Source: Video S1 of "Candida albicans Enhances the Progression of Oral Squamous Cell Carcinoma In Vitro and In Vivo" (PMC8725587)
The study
The authors expose human oral squamous carcinoma cell lines to the yeasts Candida albicans or Candida parapsilosis, in culture and in mouse models, and test whether the fungi change the behaviour of the tumour cells.

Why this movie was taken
It is the untreated control for time-lapse recordings of HSC-2 oral squamous carcinoma cells; two companion movies show the same cells with live C. albicans or live C. parapsilosis. No fungus is added here. According to the methods, cells were grown to full confluence in a 24-well plate around a 500-µm culture insert, which was removed before imaging to leave a cell-free gap. Images are single-panel, greyscale, transmitted-light views from a CytoSMART Lux2 imager, with no fluorescent marker. The printed clock runs from 0 h to 17 h 15 min; about 208 distinct frames suggest one image about every 5 min (inferred). Scale bar 200 µm. The paper does not identify the small round objects in the gap.

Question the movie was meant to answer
How do untreated HSC-2 cells move and behave at the gap and in the surrounding layer over the recording?

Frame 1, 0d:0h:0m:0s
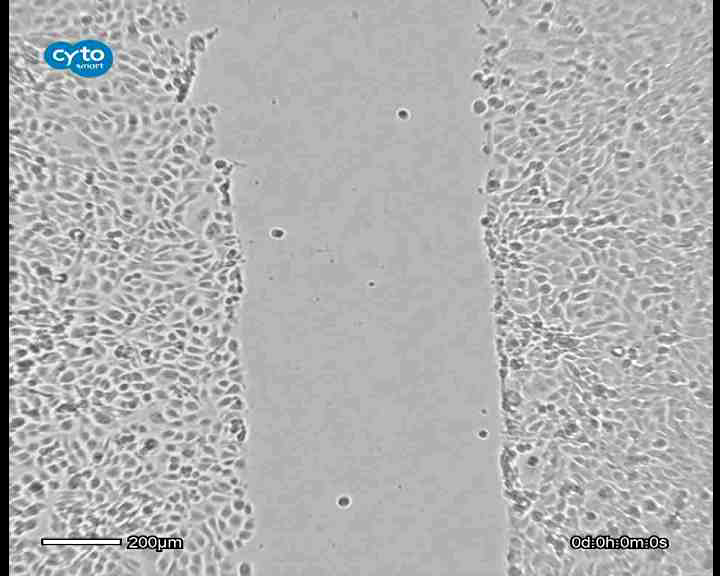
HSC-2 cells are epithelial cancer cells from an oral squamous carcinoma, and here they form two confluent sheets facing a strip of bare plastic where the culture insert stood. In epithelial sheets generally, cells are held together by cadherin junctions and anchored to the substrate by integrins. Loss of neighbours on one side lets edge cells polarise, push out actin-driven lamellipodia and pull followers along, while division adds cells behind. Because the insert is lifted out rather than the layer scratched, the free edge itself is the main cue, with little wounding. This untreated culture sets the baseline speed and style of migration against which the effect of yeast can be judged.

At time zero the cells have not yet visibly responded. Both margins still follow the insert wall, leaving a gap of roughly 600 µm, and the edge cells are compact, some rounded or piled up, without broad lamellipodia at this resolution. Behind them the cells are tightly packed, polygonal to spindle-shaped, with no shared orientation toward the gap. A ragged notch in one margin probably reflects a strip of cells peeled back with the insert. The few round bodies in the gap are probably detached, unspread cells, though they are unidentified.

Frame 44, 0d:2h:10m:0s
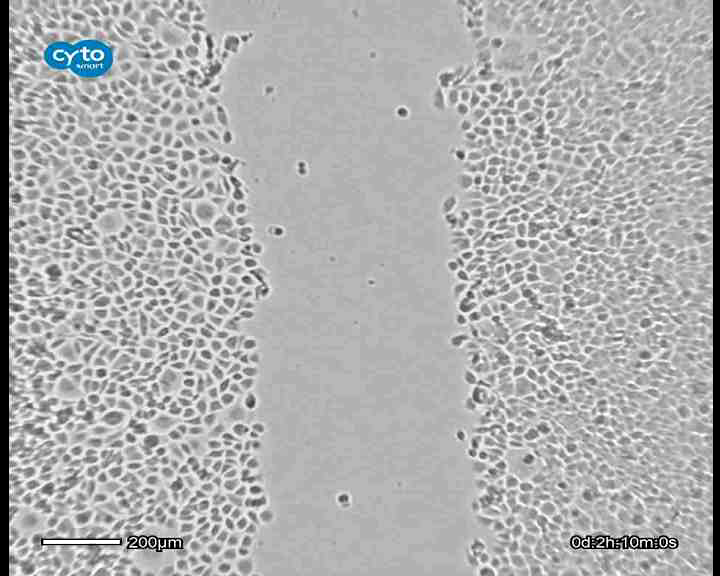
Both HSC-2 sheets have begun to move into the gap as joined fronts, narrowing it from about 620 to 490 µm at mid-height. The start is slow rather than absent: each margin creeps only about 12-15 µm in the first 40 minutes, roughly two-thirds of the later pace. That fits edge cells needing time to polarise and build new adhesions. One sheet covers roughly 100 µm and the other about 50 µm, perhaps because they differ in density or edge damage. Their straight margins become scalloped as some groups of cells pull ahead, yet I see no cells leaving the front, so cell-cell adhesion is probably holding.

Within the first 20–40 minutes, as this advance begins, the elongated, overlapping cells take on a rounder, cobblestone form. This may be recovery from handling or warming, though focus could contribute. Division is too slow to explain this much closure so soon; migration and relaxation of the crowded layer are more likely. The round bodies in the gap do not spread, and a few more settle there.

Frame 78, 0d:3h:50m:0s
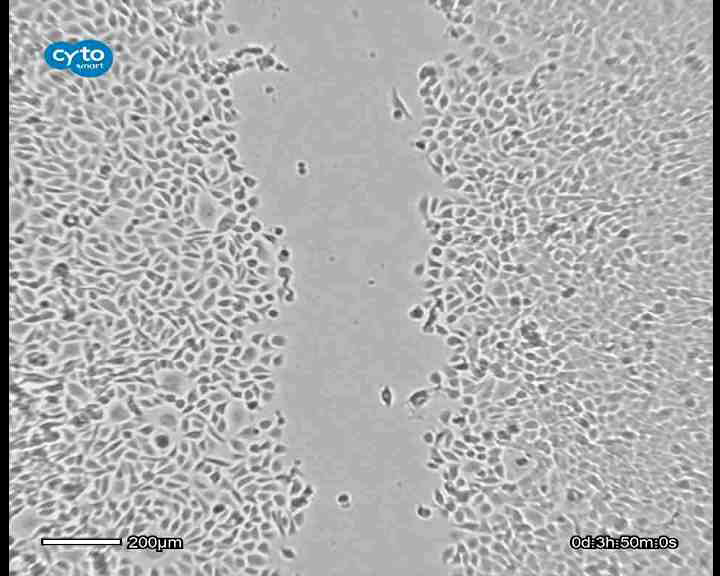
The two HSC-2 sheets keep closing the gap collectively, but cohesion at the front is loosening locally. The gap at mid-height shrinks from about 490 to 320 µm, and each front now advances at very roughly 40 µm/h, unevenly along its length.

From about 3 h, many cells well behind one margin change from cobblestones to spindles, often with their long axes pointing toward the gap. Pulling by cells ahead, transmitted through junctions, could stretch followers this way; their own polarisation could do the same. Many front cells stay compact, so the elongation is not confined to leaders.

A spindle-shaped cell leaves the opposite margin and reaches a round body in the gap, which shifts slightly. Lower along that margin, a protruding cluster gives way to one separate cell and another barely attached. The earlier picture of an intact front therefore no longer holds everywhere: even without yeast, a few cells break away. This suggests weak local adhesion, but does not establish epithelial-mesenchymal transition.

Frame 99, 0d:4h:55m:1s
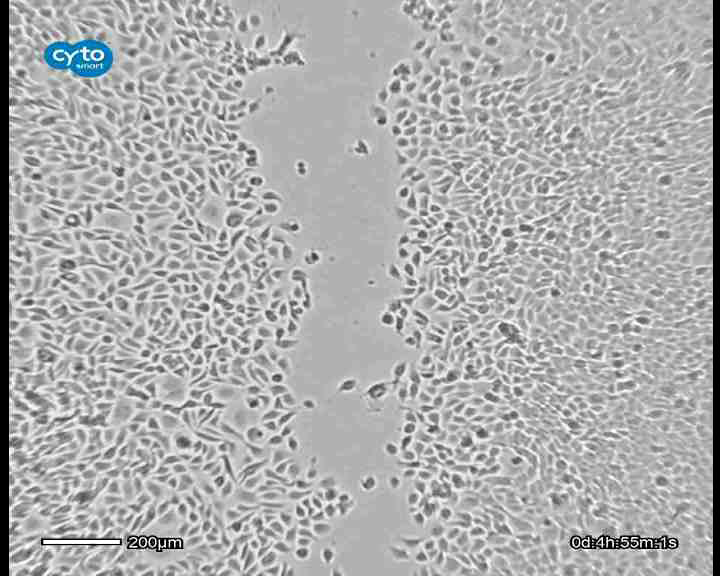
Both HSC-2 sheets now advance faster, at roughly 55 µm/h each against 40 before, narrowing the gap at mid-height from about 320 to 200 µm, but unevenly. Lower down, a multicellular tongue from one sheet reaches a round body and cuts the gap to about 150 µm. Parallel spindles stand behind it from about 4 h 25 min, and followers in the opposite sheet also lengthen, then partly shorten by 4 h 55 min. Cell shape therefore seems to follow changing local traction or polarity, rather than a lasting change of cell type.

Single cells migrate too. The separate cell below mid-gap travels about 100 µm, nearly twice the front's pace, turning its long axis across the gap, which suggests active crawling. Its neighbour advances similarly while tethered to the sheet by a thin link, so its junctions probably stretch without breaking. Higher up, the spindle flattens by 4 h 25 min into a pale disc beside its round body, and its sheet catches up; it probably respread rather than rounded for division. A compact cell next to it leaves the same margin from about 4 h 20 min and ends about 150 µm from where it sat at 3 h 50 min, the last 60 µm in 15 min. It keeps a thin fan ahead of its dense body while unattached bodies nearby stay put, which fits lamellipodial crawling rather than drift.

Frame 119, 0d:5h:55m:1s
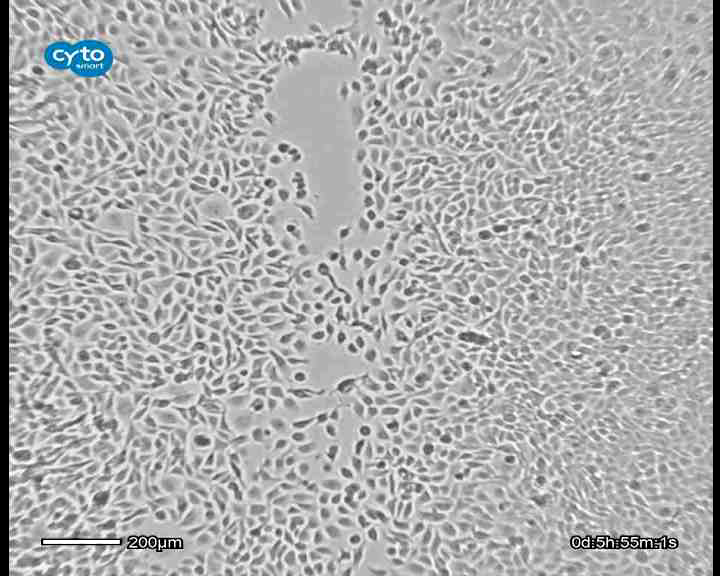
The two HSC-2 sheets now meet, and the gap breaks into pockets. The tongue lower down reaches the opposite sheet by about 5 h 35 min, cells join across mid-height around 5 h 45 min, and a bridge forms near the top by 5 h 55 min. The last 200 µm at mid-height disappears in under an hour, about one and a half times as fast as before, and the upper pocket narrows from about 340 to 200 µm. Closure therefore quickens along the whole margin, probably helped by small protruding groups that bridge the remaining space.

Cells well behind both edges flow inward, at about 55 µm/h in the sheet that carries a dark clump (the clump itself travels about 85 µm) and about 40 µm/h in the other. A few large flat cells in that second sheet barely shift while neighbours pass them, so they are probably more firmly attached. Both sheets flow forward, one being somewhat more mobile.

The compact cell that left the upper margin crosses the rest of the gap at over 300 µm/h, pushes a pair of round bodies ahead of it and joins the opposite margin by about 5 h 35 min. The separate cell lower down joins that sheet at about the same time; its tethered neighbour stays linked and finally spans its pocket. Cells at the seam remain loosely spaced, so contact has not yet produced a tightly packed layer; new junctions cannot be judged without a marker.

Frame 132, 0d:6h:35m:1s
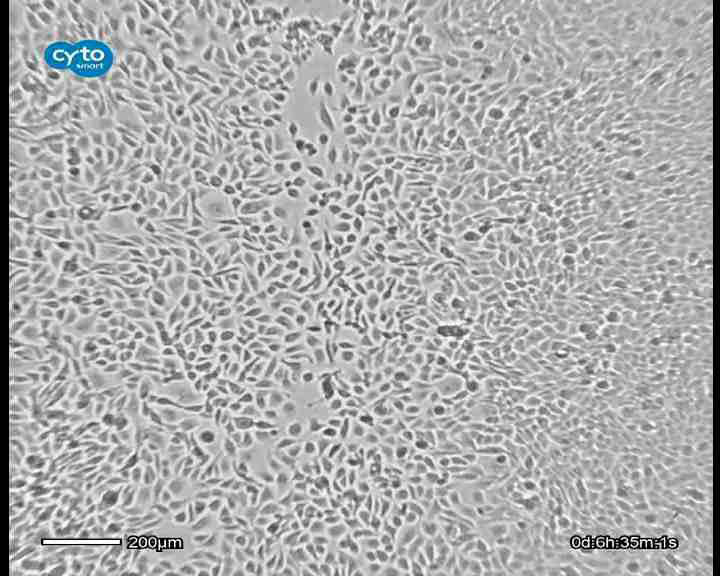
The two HSC-2 sheets continue to close the gap, now from the meeting points outward. The upper pocket shortens from roughly 480 to 240 µm, mainly by filling from its lower end, and its width falls from about 210 to 80 µm. Spindles from one margin enter it, lying along the pocket rather than across it, so cell polarity here need not follow the shortest route to the other side.

Contact has not stopped either sheet. In 40 min, cells behind the seam move about 40 µm toward it in the more mobile sheet, whose dark clump covers 50 µm or so, and about 30 µm in the opposite sheet, while a large flat cell there barely shifts. Continued inflow from both sides probably explains why cells around the seam become closer packed, since the time is short for division to do this.

The formerly tethered cell loses its span between 6 h 10 and 6 h 20 min and becomes compact, with small openings beside it. It probably contracted or lost an attachment, so early bridges can be temporary even as neighbouring cells fill the space.

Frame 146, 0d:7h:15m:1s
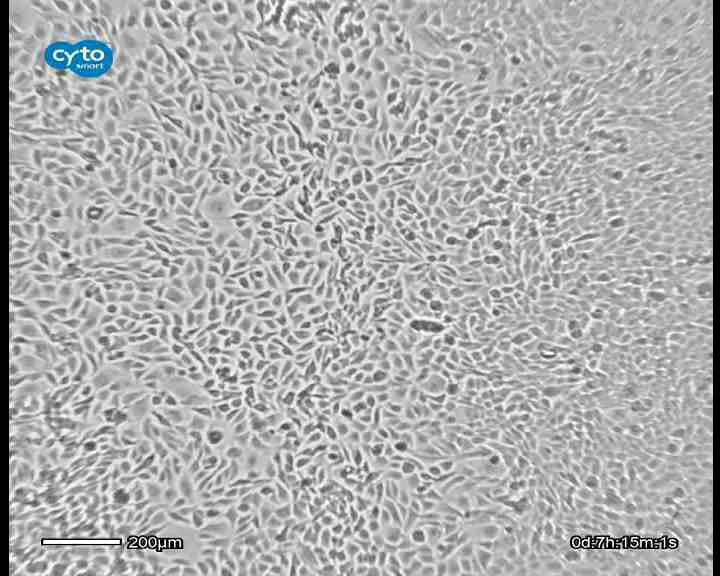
The HSC-2 sheets finish closing the gap: the upper pocket shrinks to a slit by about 6 h 55 min and fills by 7 h 10 min, the opening beside the contracted cell closes by about 6 h 50 min, and the lowest opening is nearly filled at 7 h 15 min, largely by flat, widely spread cells. The loss of that early bridge delayed local closure only briefly.

Filling the space does not stop the flow. In 40 min cells behind the seam move about 40 µm toward it in the more mobile sheet, whose dark clump covers 65 µm or so, and about 35 µm in the opposite sheet, passing the large flat cell that barely shifts. The two inflows nearly balance, so the seam at mid-height stays roughly in place and cells there are probably compressed: many become small, dark and narrow, some lying along the seam and overlapping. Contact inhibition of locomotion may stop individual cells at the junction, but collective movement persists, perhaps because followers remain polarised or stored crowding is still relaxing. Division may add cells, but it is unlikely to explain this packing in 40 minutes.

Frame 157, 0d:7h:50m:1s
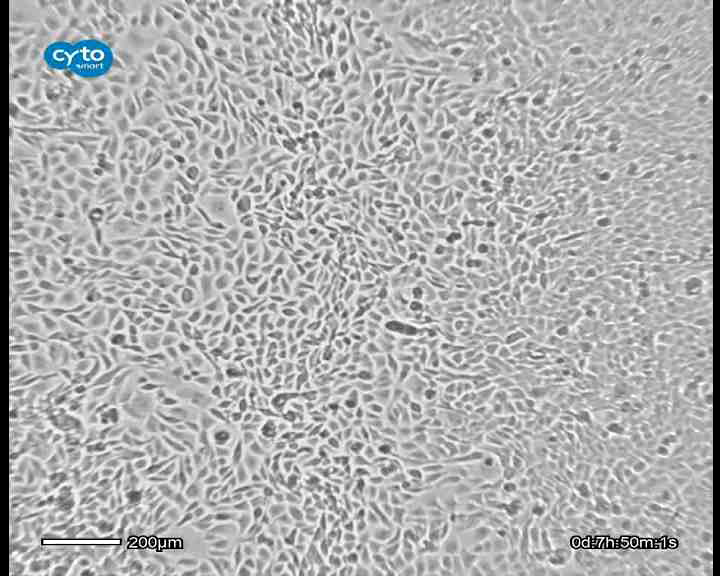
The HSC-2 layer keeps flowing toward the seam from both sides although no open gap remains to fill. In 35 min most cells behind the seam move about 30-45 µm in the more mobile sheet and about 20-40 µm in the opposite one, only slightly slower than during closure. The dark clump covers 60 µm or so, more than the cells around it, so it may partly slide over the layer, but the flow is shared by whole sheets. It is uneven: a stretched cell lower in the mobile sheet shifts only about 15 µm, probably because local adhesion or crowding resists it, and a large flat cell in the opposite sheet stays put while neighbours pass.

At the lower seam, a dark, folded group is carried about 60 µm into the opposite sheet's side. Cells along the mid-height seam stay small and narrow, many lying along it, as expected if opposing layers squeeze them. Contact inhibition has therefore not yet halted collective movement. Persistent polarity or relaxation of stored crowding could sustain it; these images cannot separate the two.

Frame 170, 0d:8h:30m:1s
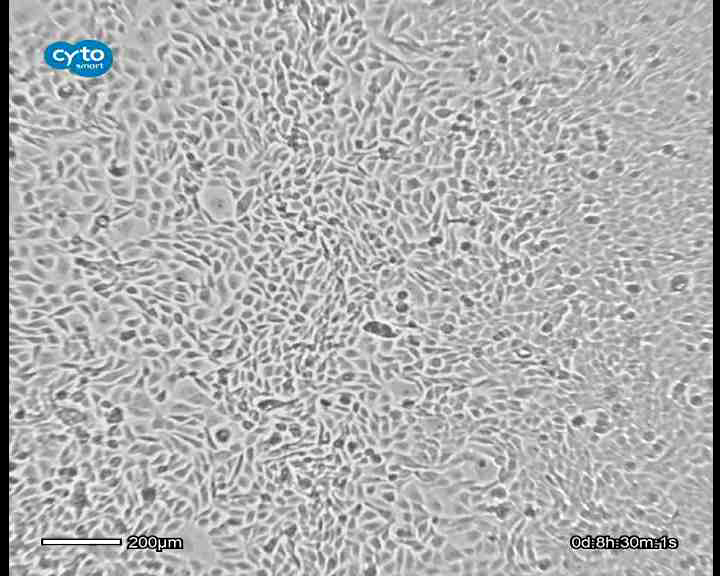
Both HSC-2 sheets still flow toward the closed seam, but the balance begins to tip. In 40 min cells behind the seam move about 35-45 µm in the more mobile sheet and about 30 µm in the opposite one, and the seam itself is displaced roughly 15-20 µm into the slower sheet. Cells farther from the seam generally move less, and faster motion nearer it would stretch the layer behind; a pale, flattened area does appear below the clump. The dark clump moves about 60 µm while the two rounded cells beside it cover 35-40 µm, so it is an imperfect tracer and probably slides over the layer in part.

In the opposite sheet, the large flat cell barely shifts but acquires a rounder outline, perhaps because neighbours crowd around it as they pass. The folded group carried across earlier is now nearly stalled. Mid-seam cells remain narrow, so crowding slows movement locally without yet arresting either sheet.

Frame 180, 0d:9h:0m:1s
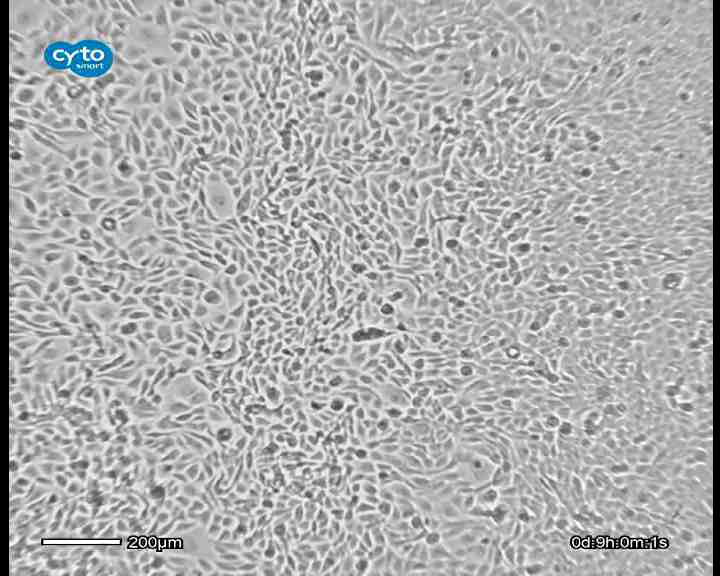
The more mobile HSC-2 sheet keeps its pace and starts to drive the closed seam into its neighbour. In 30 min cells behind the seam move about 25-35 µm, still near 55 µm/h, and those farthest from it about 20 µm. The dark clump covers only about 30 µm, roughly 60 µm/h against 90 before, so it no longer outruns the layer. In the opposing sheet, cells within about 100 µm of the seam stall or are carried slightly outward, while those farther back still move about 10-20 µm inward, so the tissue between is squeezed. In colliding MDCK sheets, the denser tissue displaces the less dense one (PMC9276766); the mobile sheet here looks roughly a fifth denser, so a pressure difference probably contributes. The large flat cell stays put, and its outline narrows again.

The paired rounded cells separate: one moves about 40 µm, the other only 15 µm, so neighbours still rearrange. Elsewhere in the mobile sheet, at least two cells turn dark and rounded, one within about 5 min and still so at 9 h. Mitotic rounding is plausible, but crowding-induced extrusion or death could look alike, and I see no daughters yet.

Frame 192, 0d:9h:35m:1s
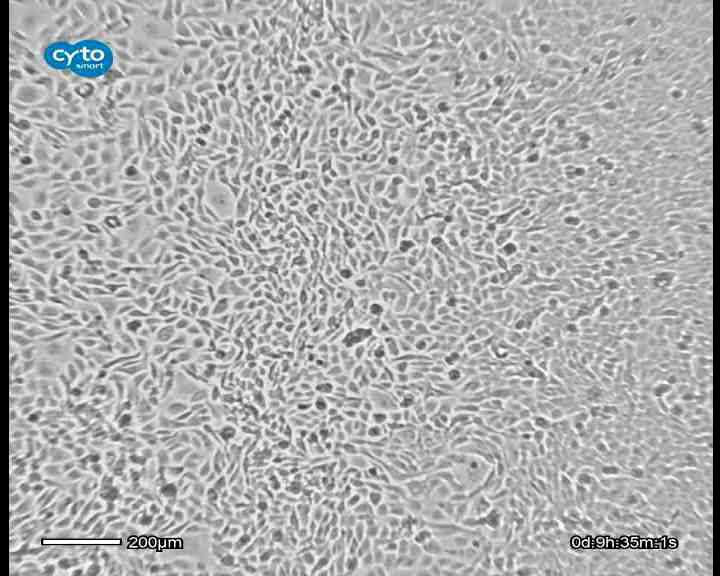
The HSC-2 layer still converges, slowing only slightly, but the line where the two flows meet has left the seam and now lies roughly 120-230 µm inside the opposing sheet. Cells between it and the seam are carried about 5-25 µm outward in 35 min, while those beyond it still creep mostly 10-25 µm inward, so compression comes from both sides but its focus has shifted. In the mobile sheet the dark clump covers about 28 µm and becomes shorter and more oblique, losing its trailing tip within the first 10 min. Several dark cells around it travel 28-40 µm, whereas cells far from the seam move about 15-25 µm, so the gradient that stretches this sheet persists. A large flat cell lower in the same sheet moves under 10 µm, and neighbours curve around it, suggesting firmer local anchorage.

Just above the clump, one dark body in a pale, flattened area is replaced by two small side-by-side profiles by about 9 h 30 min. This may be a division, but rearrangement or overlap remains possible. Several other dark rounded cells persist throughout without visible daughters, and another cell becomes rounder, so rounding alone still cannot separate mitosis from extrusion or death.

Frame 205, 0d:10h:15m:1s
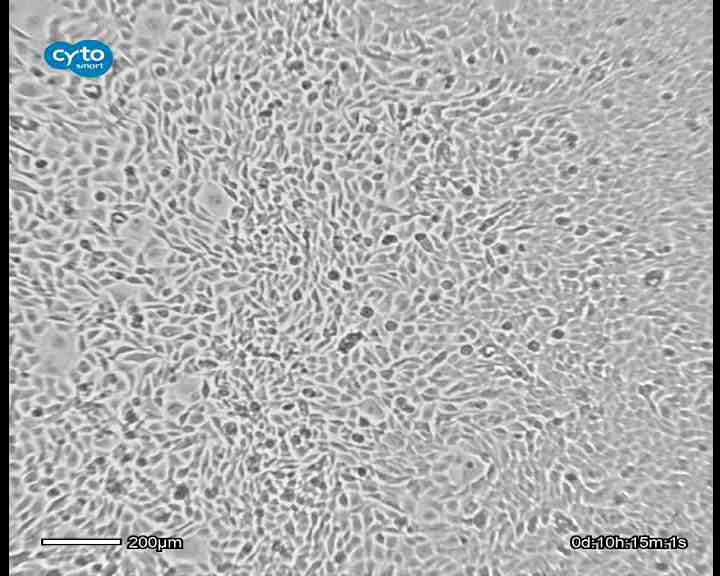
The HSC-2 layer still converges, but the opposing sheet now yields over a band beside the seam. Within roughly 135-260 µm of the seam its cells are carried outward, by up to about 30 µm in 40 min, while those beyond still move roughly 10-20 µm inward. Its large flat cell, nearly static until now, lies in this band and drifts about 20 µm away from the seam. Packed seam cells probably push them back, although traction from the opposing sheet's own side could do the same.

In the mobile sheet, the dark clump covers only about 25 µm, nearby dark cells 25-40 µm and distant cells 20-30 µm, so the speed gradient is shallower than before. The pale, flattened area above the clump shrinks from about 9 h 55 min as cells occupy it, suggesting that local stretching is easing. The anchored flat cell lower down still moves only about 10 µm.

One dark rounded cell in this sheet becomes smaller and paler after about 10 h, and others appear rounded. Mitotic exit is possible, but I cannot identify daughters confidently; several rounded cells simply persist.

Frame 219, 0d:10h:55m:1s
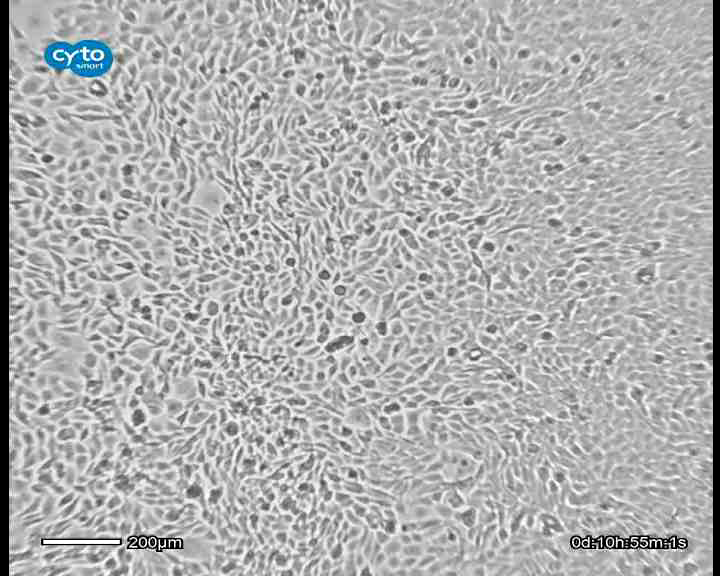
The HSC-2 layer keeps converging, but the mobile sheet now seems to be piling up behind the seam. In 40 min the dark clump and nearby cells move about 22-26 µm, slower than several cells midway back, at roughly 34-36 µm, while distant cells cover about 14-26 µm. Faster followers behind slower cells would extend compression backward from the seam. The anchored flat cell still creeps only about 15 µm.

The opposing sheet continues to yield in a band roughly 170-250 µm wide: its large flat cell drifts another 15 µm or so away from the seam, with a neighbour moving about 24 µm the same way, while cells beyond the band, especially lower ones, still move 14-30 µm inward. This favours a push from the crowded seam over movement of one cell alone.

Near the upper seam, two dark rounded cells give way to side-by-side pairs by 10 h 55 min, the best sign of division so far. Such divisions would add to crowding, though overlap with neighbours is not excluded.

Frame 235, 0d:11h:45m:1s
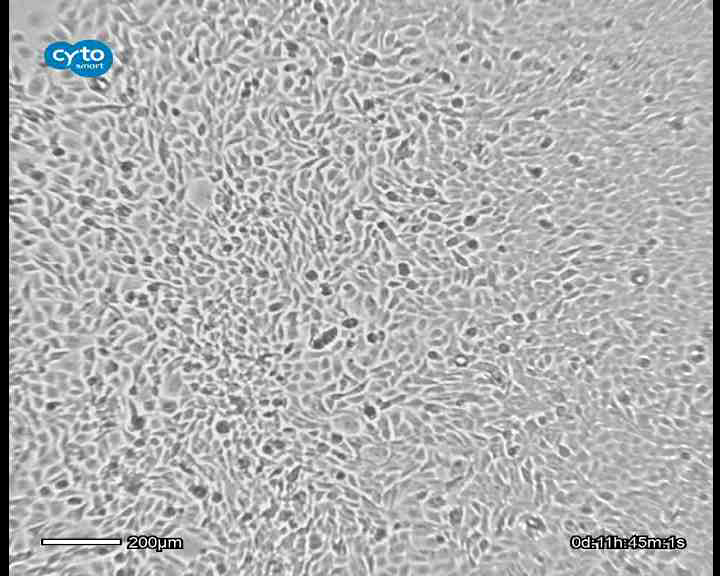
The mobile HSC-2 sheet keeps pressing on the seam, and much of the opposing sheet now gives way. In 50 min, several cells midway back move about 40-50 µm, but two rounded cells ahead of them cover only 32-36 µm, so followers still close on slower cells. The dark clump moves about 42 µm, so it has not slowed further. In the opposing sheet, cells up to about 300 µm beyond the seam are carried mostly 15-30 µm outward. The large flat cell drifts another 20 µm or so and becomes smaller and rounder as neighbours pack its seam-facing side. Outermost cells there still move 20-30 µm inward, so the tissue between is squeezed, and some pale, flattened areas shrink.

Above the clump, a cell that stayed round for at least 40 min gives way to two small profiles by 11 h 45 min. A neighbour beside the clump stretches from about 11 h 20 min and ends as a close pair. Both suggest division, the first more strongly; overlap remains possible.

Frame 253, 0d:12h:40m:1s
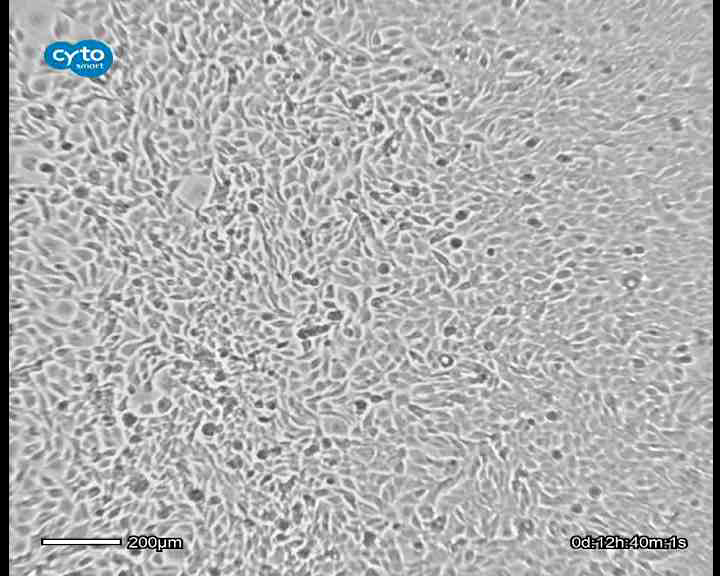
The mobile HSC-2 sheet now pushes most of its neighbour outward. In 55 min, cells from the seam to some 350 µm beyond it move about 15-35 µm away from the seam, among them a large rounded cell lower down, which moves steadily about 35 µm. Only the outermost strip of that sheet is still or creeps inward, by up to about 30 µm at its lower end, so squeezing is now confined to that strip. In the mobile sheet, cells midway back and the rounded cells ahead both move about 35-48 µm, and distant cells about 10-28 µm. Followers no longer clearly outrun the cells ahead, so backward piling-up has eased or become patchy.

The large flat cell drifts only about 15 µm outward and widens from roughly 70 to 90 µm, with angular corners. Its earlier shrinkage therefore was not lasting compression; it probably respreads, or neighbours pull on its edges. A pale patch with round bodies at its border becomes distinct lower down by 12 h 30 min, either a flattened cell or a small opening. The dark clump thins, and I see no convincing new division.

